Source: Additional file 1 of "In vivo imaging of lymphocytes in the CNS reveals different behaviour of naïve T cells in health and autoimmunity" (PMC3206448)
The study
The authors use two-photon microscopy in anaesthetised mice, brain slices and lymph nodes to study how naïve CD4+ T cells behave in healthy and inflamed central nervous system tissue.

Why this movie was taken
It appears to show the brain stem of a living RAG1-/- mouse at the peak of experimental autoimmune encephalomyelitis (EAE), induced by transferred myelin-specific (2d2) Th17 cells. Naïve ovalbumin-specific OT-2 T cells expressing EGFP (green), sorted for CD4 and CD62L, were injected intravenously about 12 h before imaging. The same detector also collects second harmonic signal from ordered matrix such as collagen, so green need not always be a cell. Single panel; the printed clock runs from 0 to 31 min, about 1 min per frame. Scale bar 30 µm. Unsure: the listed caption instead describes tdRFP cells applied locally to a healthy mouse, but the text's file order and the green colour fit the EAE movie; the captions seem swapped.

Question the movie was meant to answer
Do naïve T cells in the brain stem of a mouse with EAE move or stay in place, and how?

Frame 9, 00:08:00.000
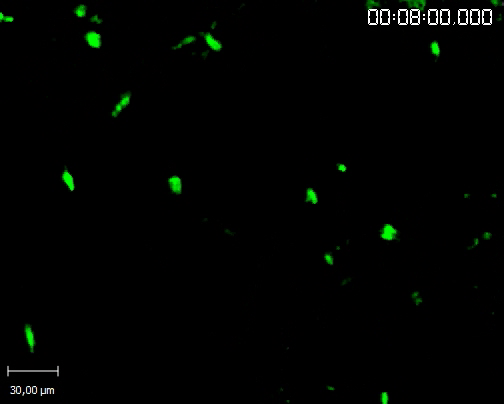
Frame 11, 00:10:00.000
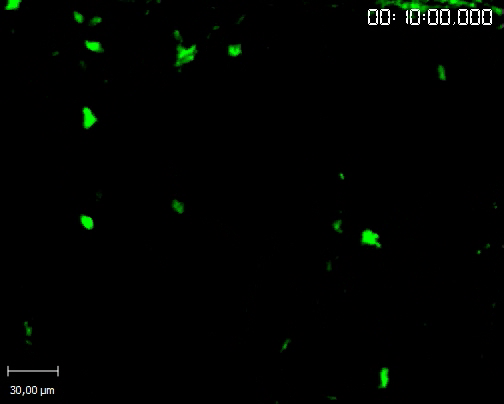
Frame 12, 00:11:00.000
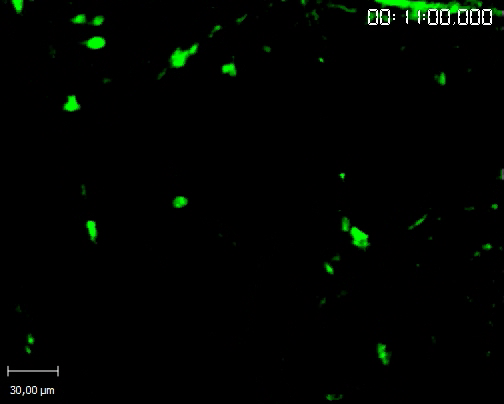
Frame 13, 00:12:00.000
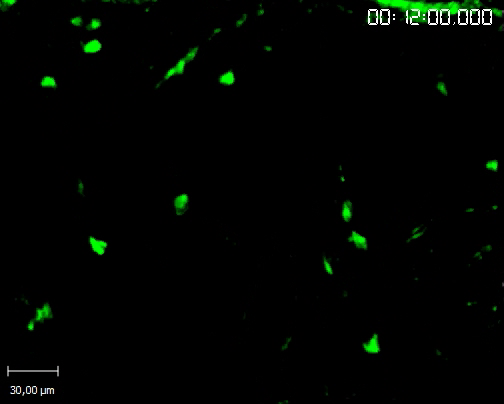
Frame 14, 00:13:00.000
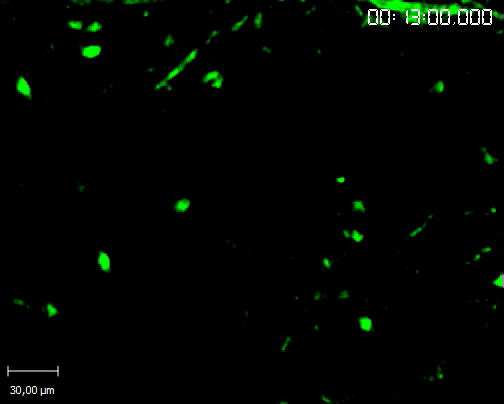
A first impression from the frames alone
One naïve cell runs almost straight for about 170 µm in 16 min. Several notes describe what looks like a single OT-2 cell: the opposite-edge crawler, then the short spindle, wedge, oval and many-pronged cell. Joined frame to frame, it travels about 170-180 µm between 8 and 24 min. By my contact-sheet estimate the net/path ratio is about 0.9. The small reference fleck drifts only about 10 µm over the same period. Naïve T cells in lymph nodes usually lose direction within a few minutes and look like random walkers at this scale, so so straight a run without expected antigen is not explained by the stop-and-go search in the notes. A vessel lumen, perivascular space, fibre track or stable chemokine cue could hold the heading. The speed, shape changes and pauses argue against free blood flow.

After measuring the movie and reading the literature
Naïve T cells run straight in inflamed brainstem
In the brain stem of a mouse with an MS-like disease, one resting-type T cell crawled almost straight for about 137 µm in 12 minutes, possibly 173 µm in 17, and a few others in the same movie also ran straight; what kept them on course was not tested.

What guided these cells could not be tested here: there is no vessel dye, no full fibre signal and no depth. What can be measured is the path.

The reader's cell is real. From the lower edge at frame 9 to frame 21 I followed it with no serious linking doubt: 137 µm net on a 140 µm path in 12 minutes, 11.6 µm/min, drift corrected. To frame 26 it would be 173 µm, ratio 0.93. That rests on one step, where a pronged cell lies ahead and a dimmer cell lies closer behind. A linker using velocity picks the first, a nearest-neighbour linker the second, which would make the cell turn back and the ratio about 0.55. I put 30% on the longer run being wrong. Shuffled frames gave no such runs.

It is not exceptional. Of at least ten automatic tracks lasting seven or more frames, four ran over 60 µm with ratio above 0.85, or two without velocity prediction. The left-hand cell covered 139 µm in 16 minutes. Two measured neighbours stayed within 20 µm. In the healthy-mouse movie, which is not a matched control, none of 47 tracks qualified.

Is this more than ordinary persistence? The evidence is split. Against turns of the two other straight cells, the secure segment is unusual (P=0.007) but the full run is not (P=0.09). Re-ordering the cell's own turns gives 0.06 for the full run; the tiny value for the first 12 minutes is suspect, since position error makes turns alternate. The straight runs go in opposite directions, which argues against one gradient, but they do not significantly share an axis (my hand test, p about 0.11, n=5), and one lies well off it. No fibre is visible under the path, and nearby static streaks often slant the other way. A tissue guide remains the likeliest reading, at about 50%, chiefly because the source paper shows naïve cells following fibres in the same disease; a low-turning walk is close behind.

The paper covers most of this. Fig 1B is a crop of this movie and draws what is probably the left-hand cell's early path. Fig 5A draws long, opposite tracks among inflammation-induced fibres, and the text proposes a lymph-node-like scaffold. Straightness was not measured. Straight two-way motion of Th1 cells at EAE peak is published for the spinal subarachnoid space, and brain CD4 T cells in malaria walk with about 5 min persistence. What is left is a straightness figure from a few cells in one mouse.

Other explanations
1. Persistent walk in a fast, low-turning subset without an external track: about 38%. For: P=0.09 and 0.06 for the full run; a Gaussian turn s.d. of 25°, close to A's own 26° rms, gives 0.11. Against: P=0.007 for the secure part, weakened by picking it post hoc and by cutting it where A might turn.
2. Long-range gradient: about 7%. Against: B runs opposite to A and C.
3. Inside a vessel: about 4%. Free flow is excluded by 11 µm/min; luminal crawling is untested.
4. Drift or scan artefact: about 1%. Neighbours stay put or move oppositely.
Separate question, identity: full run joins two cells at frame 21-22 or hides a reversal, about 30%; a mislink within the first 12 min, under 5%.
Also untestable: whether A is still naïve, or whether it is an OT-2 cell rather than a green 2d2 effector (the paper used 2d2.EGFP donors in some mice).

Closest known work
Nearest: PMC3206448 (source, opened). Same cells and movie, rapid motion, fibre guidance and long opposite tracks drawn. Left as new: only a straightness figure for a few cells.
PMC6813462 (opened at passages): Th1 cells at EAE peak go straight, over long distances, both ways along the rostro-caudal axis. Differs: activated cells, spinal subarachnoid space, 4.9 µm/min.
PMC10556561 (passages): brain CD4 and CD8 T cells in malaria do correlated random walks, persistence about 5 min, CD4 8.3 µm/min, mean turn 67°. Differs: activated cells, less straight than A.
PMC4334969 (passages): lymph node CD8 T cells, persistence about 2 min, isotropic, heterogeneous.
PMC7907143 (passages): infection-induced brain SHG fibres as substrate for T cells.

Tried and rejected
Drift as cause: rejected. Chance linking: rejected by 200 shuffles. Turning back at frame 22: not rejected. B starting earlier than frame 9: not relied on, two 26 µm steps. A being unique: rejected. Shared axis of straight runs: not supported, one run at 162° lies off it, withdrawn as evidence. Turn cancellation as proof of heading memory: withdrawn, localisation error can produce it. Fibre beneath A: none seen, but the display is thresholded, so absence means little. Fig 5A as the same field: not established.

